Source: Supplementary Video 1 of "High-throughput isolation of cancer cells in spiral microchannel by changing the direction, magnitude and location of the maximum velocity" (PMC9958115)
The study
The authors design a spiral microfluidic channel with a U-turn, intended to sort suspended objects by size using fluid forces alone, without labels. They test it with rigid standard particles (polydisperse 2–20 µm hollow glass; monodisperse 5 and 15.6 µm) and with human white blood cells (about 6–16 µm) and breast cancer lines MCF-7 (about 11–19 µm) and MDA-MB-231 (11–22 µm).

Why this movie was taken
The caption gives only the video number, and the text does not cite it individually. The authors imaged online, to trace objects in the chip, and offline, on slides of fluid collected from each outlet. Which applies here, and whether the round objects are cells or particles, is not stated. It is a single light-microscope view with no labels, printed clock or scale bar; no fluorescent marker is described. Flow rate, frame interval and magnification are unknown.

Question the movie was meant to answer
Not stated; probably, what do the suspended objects look like, how uniform are they in size, and how, if at all, do they move?

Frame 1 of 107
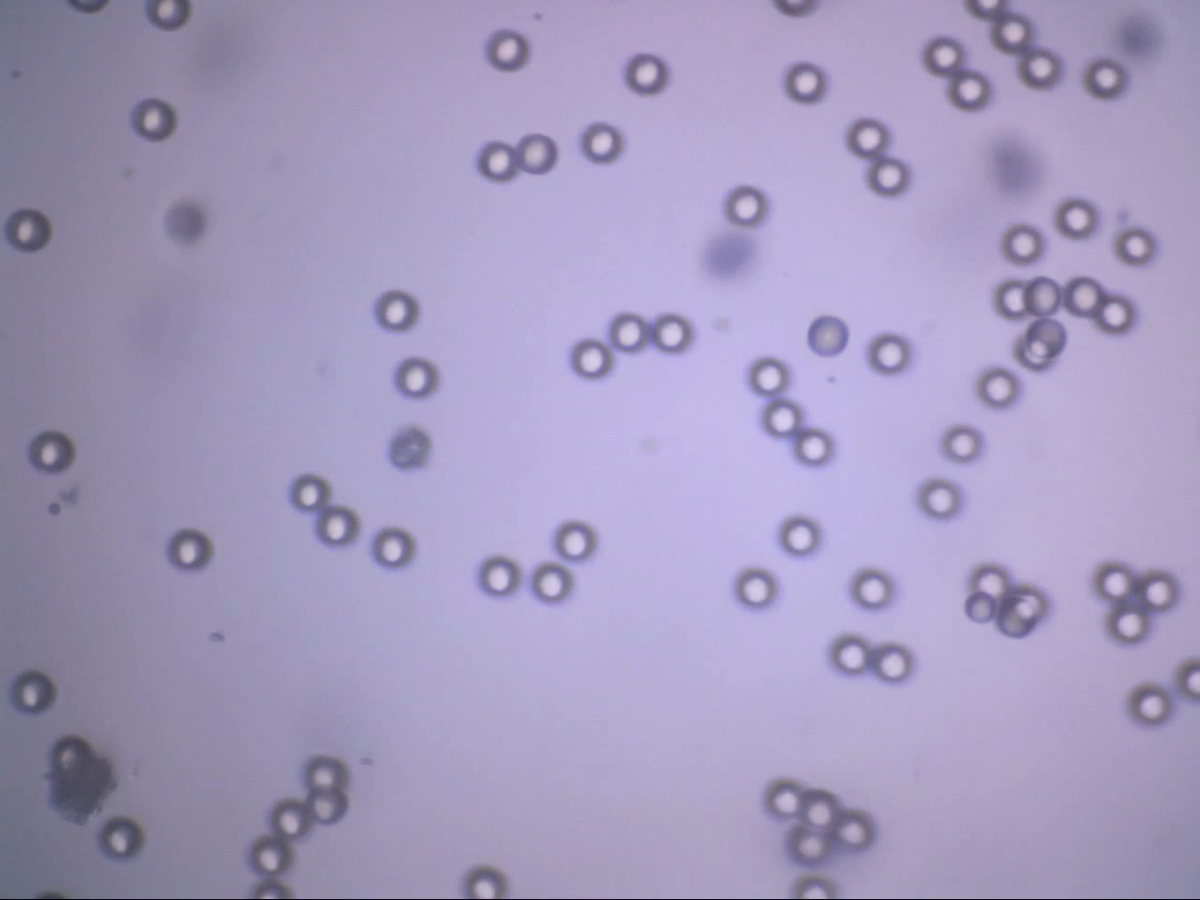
The system is a suspension of round bodies, either cells or rigid calibration particles, of the kind sent through a spiral chip. In such channels, lift from shear and the walls opposes the drag of curved secondary (Dean) flow. Because these forces scale differently with size, large and small bodies settle on different paths and leave by different outlets. Living cells also deform, which can shift those paths, so rigid spheres are only a stand-in for them.

Here most bodies are strikingly alike in diameter, each a bright centre within a dark rim, as expected when a smooth, refractile sphere acts as a small lens. That uniformity favours monodisperse particles, but rounded cells, including biconcave red cells, could look similar at this focus. A minority are paler and thin-edged, one has a mottled interior and one is clearly smaller; these may be cells, or similar bodies at another depth. Overlapping outlines and blurred bodies show that the suspension occupies several depths.

Many bodies sit singly, others touch in pairs or short chains, and one adjoins a dark, ragged aggregate. No channel wall or focused stream is visible, so this is probably fluid on a slide, but one frame cannot show whether anything is moving.

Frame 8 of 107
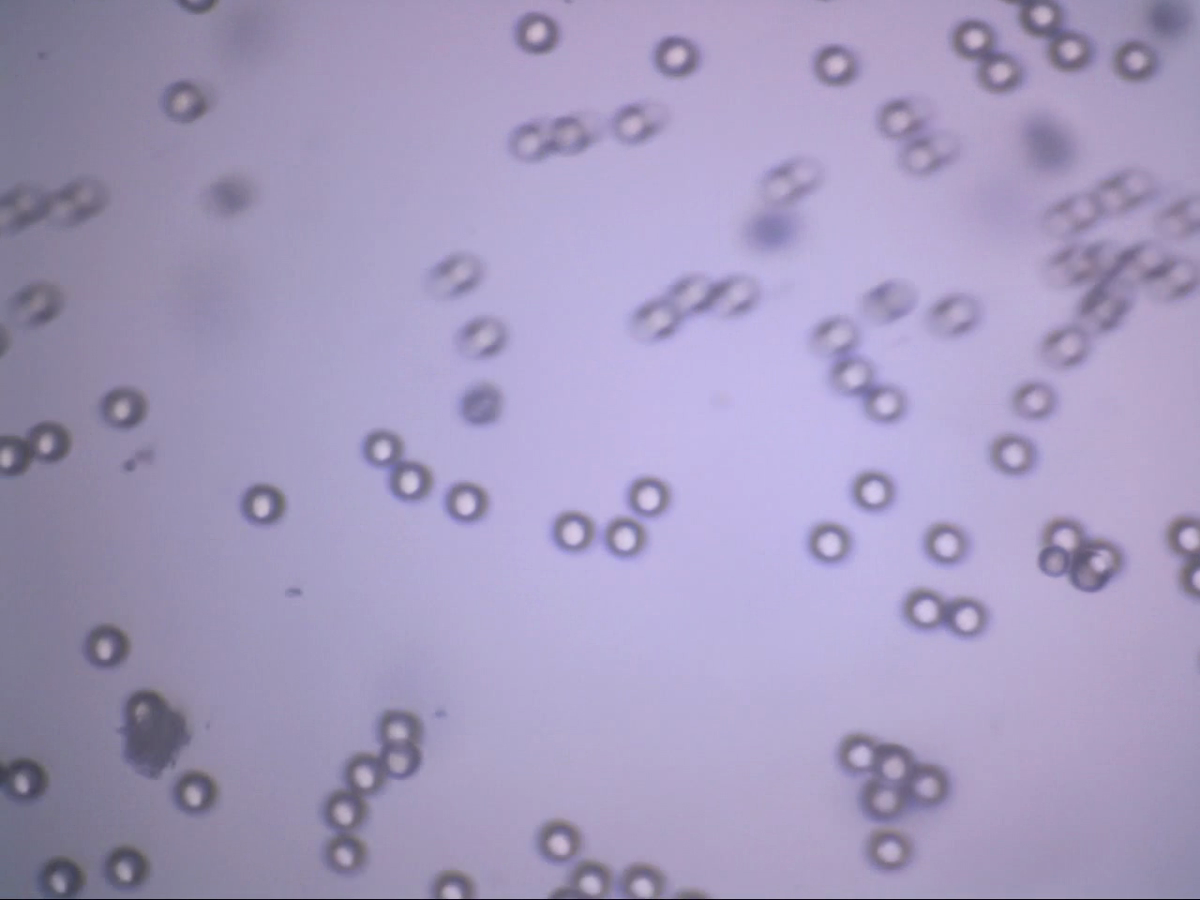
The suspended bodies are not streaming past one another: the whole population is carried along together, most likely because the slide is being moved. After slight back-and-forth trembling, the displacement becomes large only over the last two frames. Pairs, chains and clusters keep their spacing through it, the small body stays against its larger neighbours, and the ragged aggregate keeps its attached sphere. Blurred bodies at other depths shift as far as sharp ones beside them, whereas flow in a channel would normally carry bodies at different depths at different speeds. This strengthens the earlier reading of fluid on a slide, so nothing here shows sorting.

The bodies have probably settled or stuck, since neither swimming nor crawling is visible; this brief interval cannot separate quiet cells from rigid particles. The elongated, doubled outlines come from the camera recording during movement, not from bodies deforming under shear. Bodies appearing at the edges are simply newly brought into view.

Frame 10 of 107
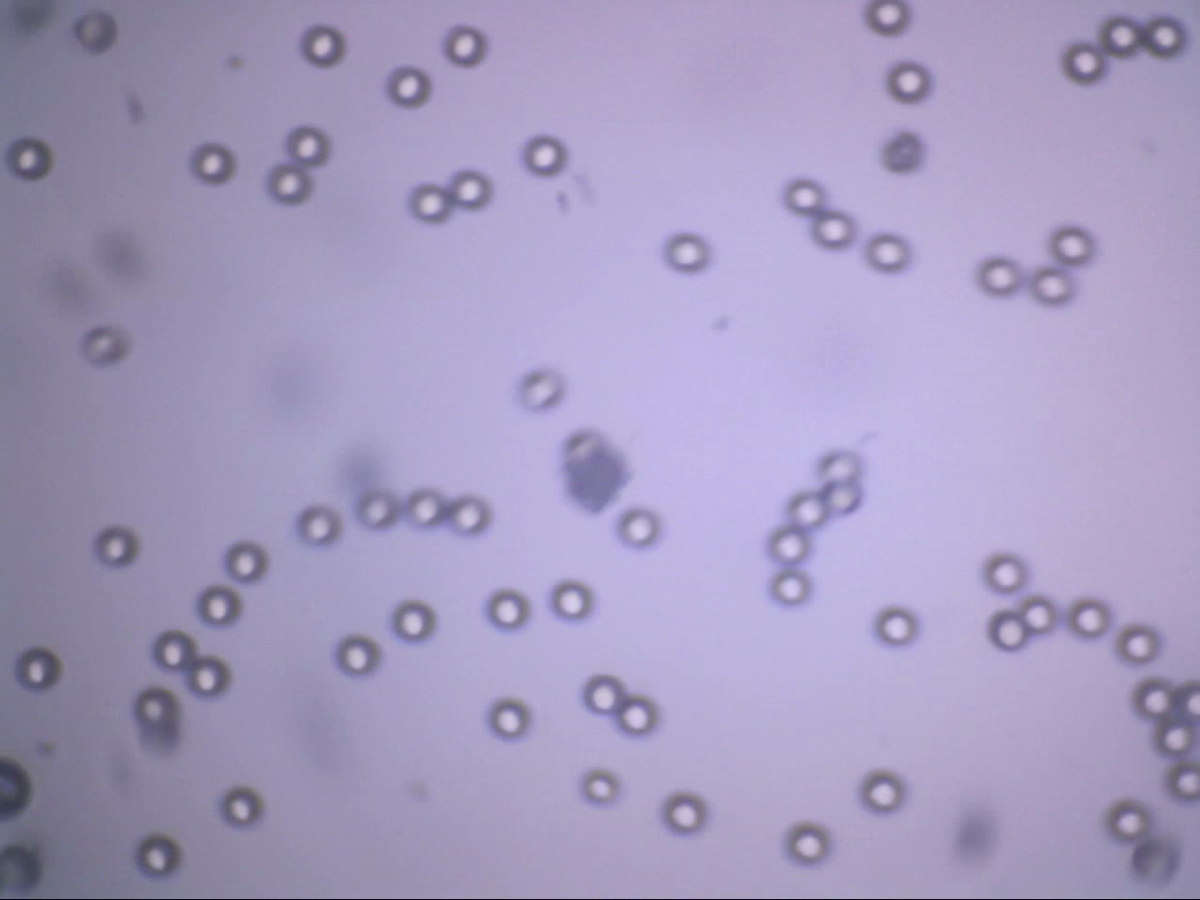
The bodies have been carried together onto a neighbouring stretch of the same suspension by one quick jump, then nearly halted, most likely as the operator moved the slide. A chain of five, a bent trio, the mottled body and the aggregate with its attached sphere all travel almost the same distance and direction, keeping their spacing. No body lags or overtakes by size, so there is still no sign of sorting. The intact groupings fit settled or adhering bodies, but such a move need not shear the fluid much, so they say little about how strongly the bodies stick.

The newly exposed bodies are mostly the same diameter as before, with one clearly smaller and a few mottled or pale. This wider sample argues against the 2–20 µm glass mixture and favours monodisperse particles, though a uniform cell population remains possible. Some paleness is only motion blur: the sphere above the aggregate was dark-rimmed before the jump, so pallor alone is weak evidence for a different body.

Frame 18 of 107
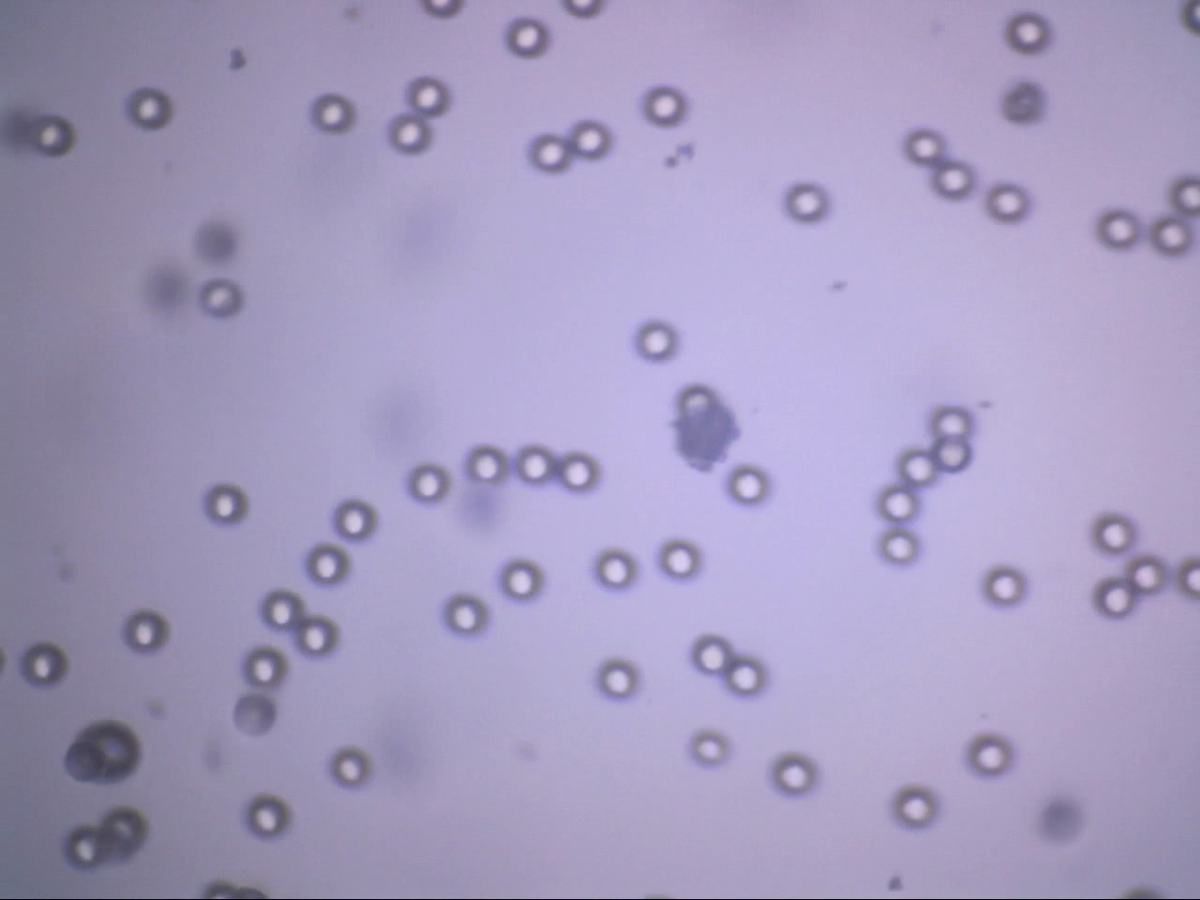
The suspension behaves as two groups: bodies resting in one plane, probably settled on the glass, and others free in the liquid at different depths. As the earlier jump stops, the sharp chains and clusters halt together. Meanwhile, blurred bodies slip past them; one crosses from one side of the curved chain to the other, and a pale body emerges from beneath its sphere. Unequal slips fit residual liquid motion that differs with depth. This corrects my claim that blurred and sharp bodies always travel together. After a pause, a second slide move carries both groups with much less slip. Nothing here sorts bodies by size.

The sphere above the aggregate regains its dark rim at rest, confirming motion blur, while the mottled body keeps its texture, so that is probably its own. A wider, thick-rimmed ring now fully in view may be a larger particle, bubble or defocused body, a caution against perfect uniformity. No body crawls or changes shape, leaving cell or particle unresolved.

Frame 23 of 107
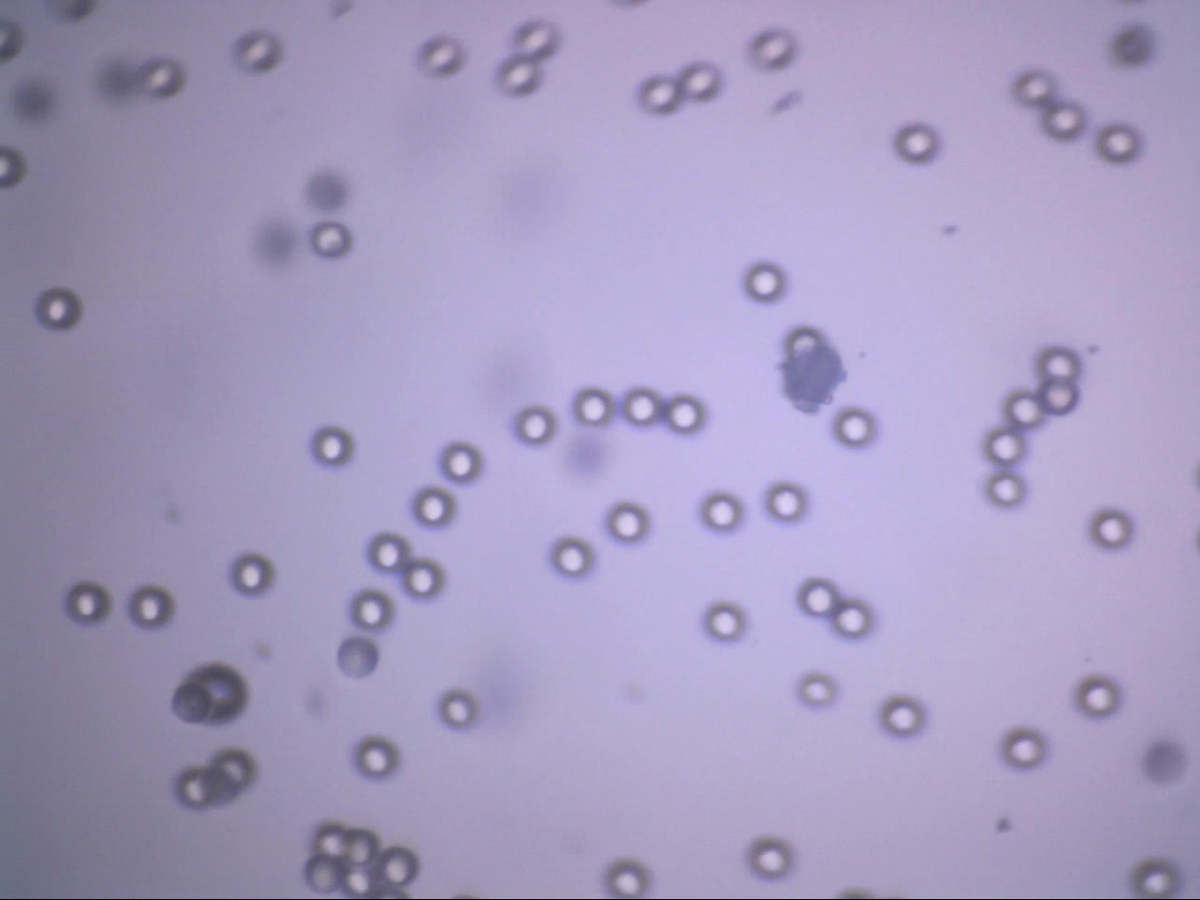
The suspension still behaves as a settled layer beneath freely suspended bodies. The slide is probably pushed along in two uneven bursts with a near-pause between them. The five-body chain, the aggregate with its sphere, the small body and the wide ring all travel together, so neither size nor clustering changes how they move.

Blurred bodies mostly follow but drift a little out of register. Several fall slightly behind in the same general direction, and one very faint, presumably more distant body lags most. That shared lag fits liquid dragged along unevenly at different depths better than swimming or random Brownian jitter.

A crowded clump of about six bodies comes into view, some overlapping, so contact extends beyond pairs and chains. Stickiness or settling into contact could explain it, in cells or particles alike. The stretched outlines, confined to part of a frame because its rows are read in turn, disappear at once, so they are not deformation.

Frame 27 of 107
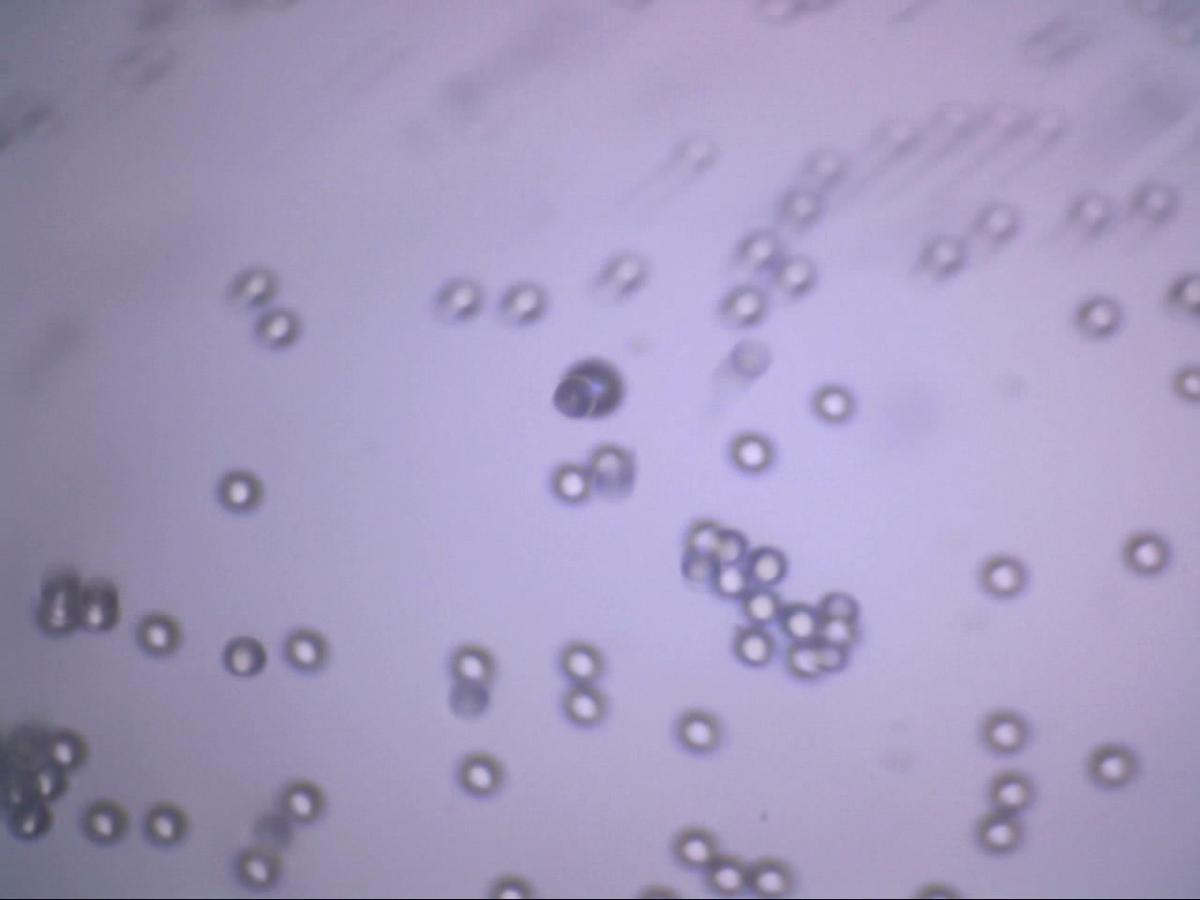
The suspension is mostly resting while the slide is carried over it: bodies creep together for a few frames, then jump a long way. The wide ring keeps its overlapping smaller partner, and single spheres, chains and clump move almost equally, so size still makes no difference to their motion.

Two pale, thin-edged bodies are less firmly placed. One beneath the curved chain and another beside a close pair end up about half a diameter ahead of their neighbours, on the side toward which the slide is travelling, and a fainter, blurred body probably slips further. Shared forward slip fits liquid running on as the glass slows and carrying loosely held bodies with it, not independent swimming. A pale body at the clump's edge shifts the same way by only about a fifth of a diameter, so contact or crowding may restrain it.

The clump of about six was only its visible edge: it contains roughly a dozen bodies, and other dense, overlapping groups appear, including a dark pile that is separate from the ragged aggregate. Sticking or settling could produce these. If such groups exist in flow, they could behave as larger objects and blur size sorting. Whether they are cells or particles remains unresolved.

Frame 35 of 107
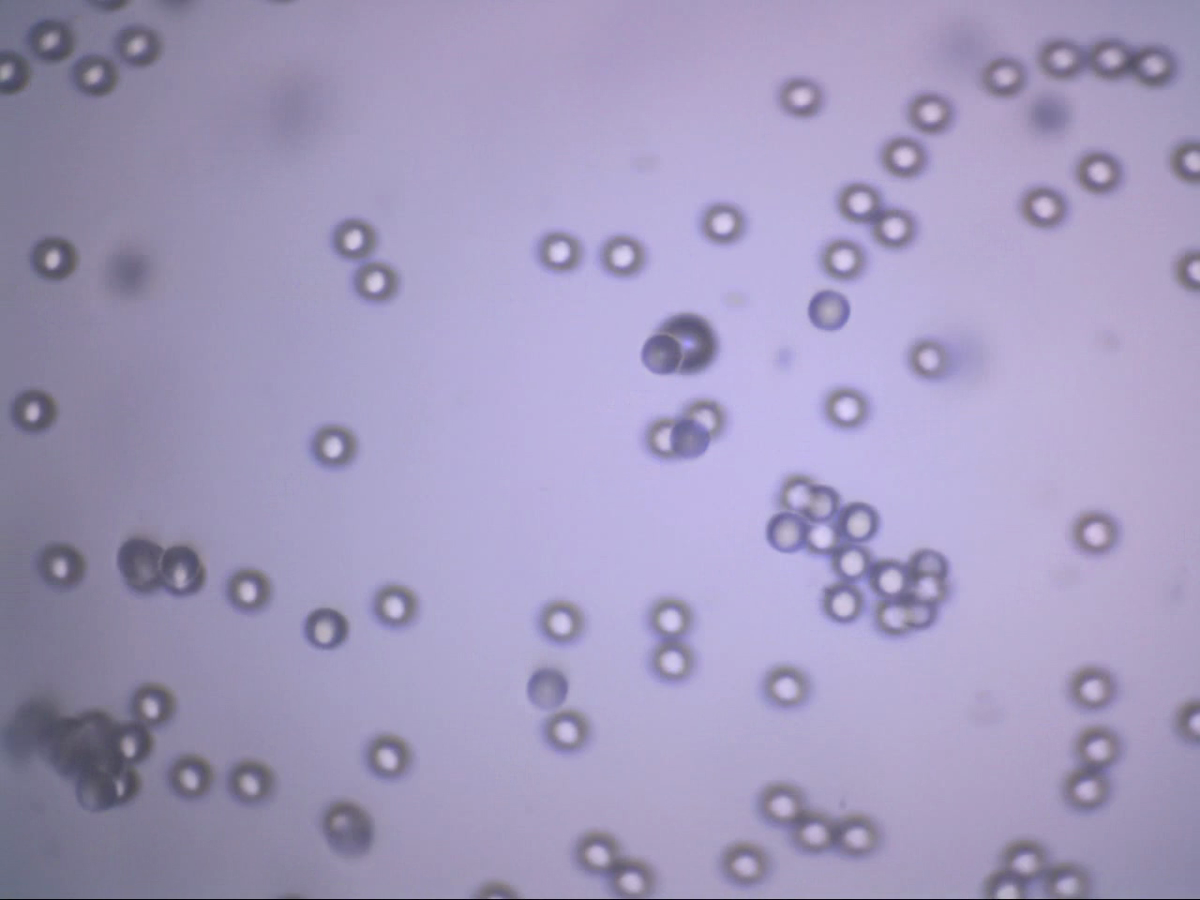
The suspension's loosely held bodies swing back as the fast jump ends, while the settled layer holds. The pale bodies beneath the curved chain and beside the close pair, just carried ahead of their neighbours, return to within about a sixth of a diameter of where they lay before the jump. The clump's pale body also returns to its edge. Another pale body drops about 1.2 diameters in one frame, from near one sphere to the next, then rebounds by about a quarter. The return runs against the slide's direction of travel, so it looks like recoil of briefly disturbed liquid, perhaps in a thin film that flexes. Swimming would not reverse in all of them together, and would continue between moves. In the later, shorter push these bodies keep their places.

Another pale body lies across a sphere, first below it and later more nearly over it, so the oval, mottled outline near the dark pile is an overlap, not a deformed cell. At rest, pale bodies show crisp edges and a width of one touching distance, the common diameter, so many are probably the same kind of body at another depth. Cell or particle remains unresolved.

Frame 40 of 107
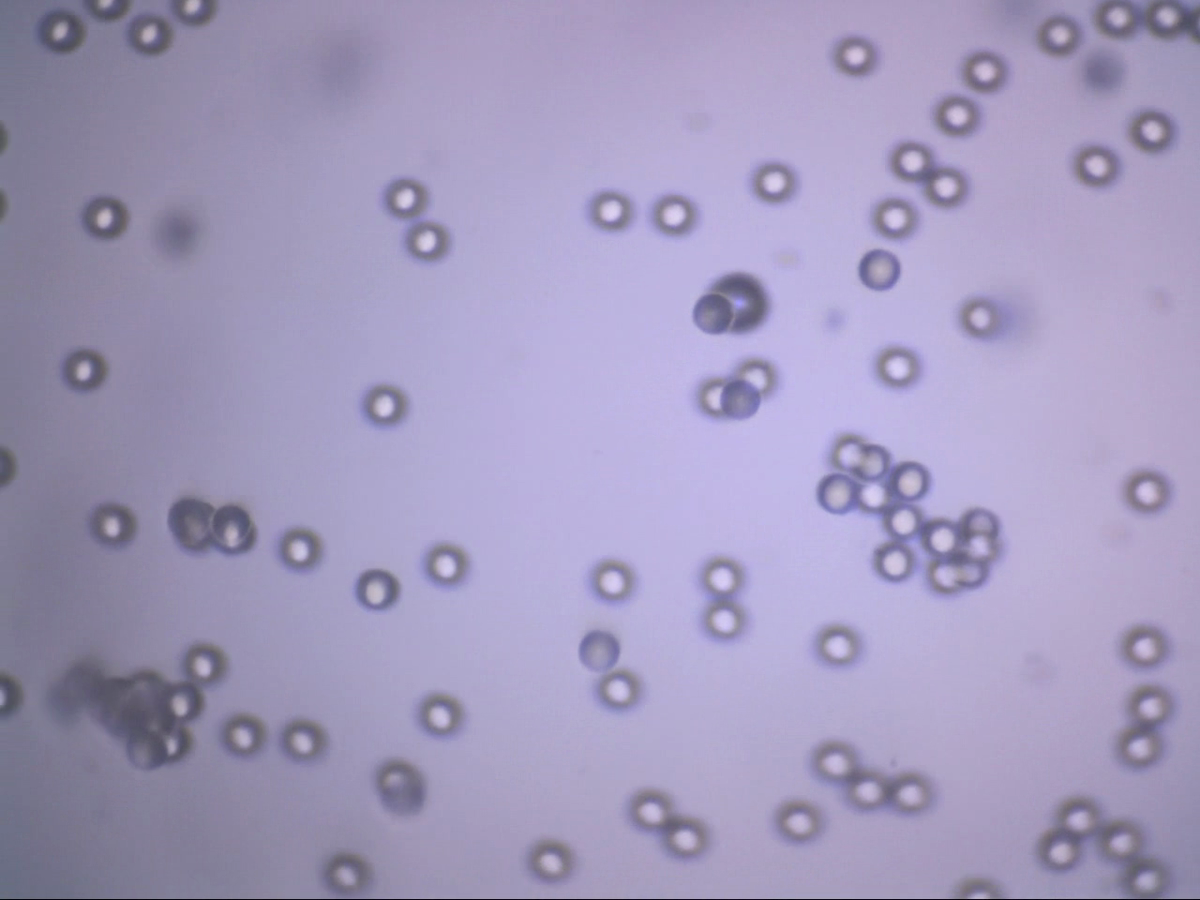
The suspension keeps its arrangement while the slide is probably nudged by only about one and a half body diameters: it creeps for several frames, then moves in one short jerk. The settled spheres, dozen-body clump and dark pile travel together. The pale bodies now do too, staying beside the wide ring, across the close pair and against the sphere they reached earlier.

This refines the idea that any sharp jolt dislodges the loose subset. The jerk is brisk enough to double some outlines, yet nothing clearly slips, so a longer or faster move is probably needed for the liquid to drag bodies past their neighbours. Holding position therefore does not prove adhesion. Even the blurred bodies at other depths lag slightly at most.

The pale bodies neither wander nor change shape, giving no sign of swimming or crawling. Rigid particles and quiet rounded cells would both behave this way, and no size sorting appears.

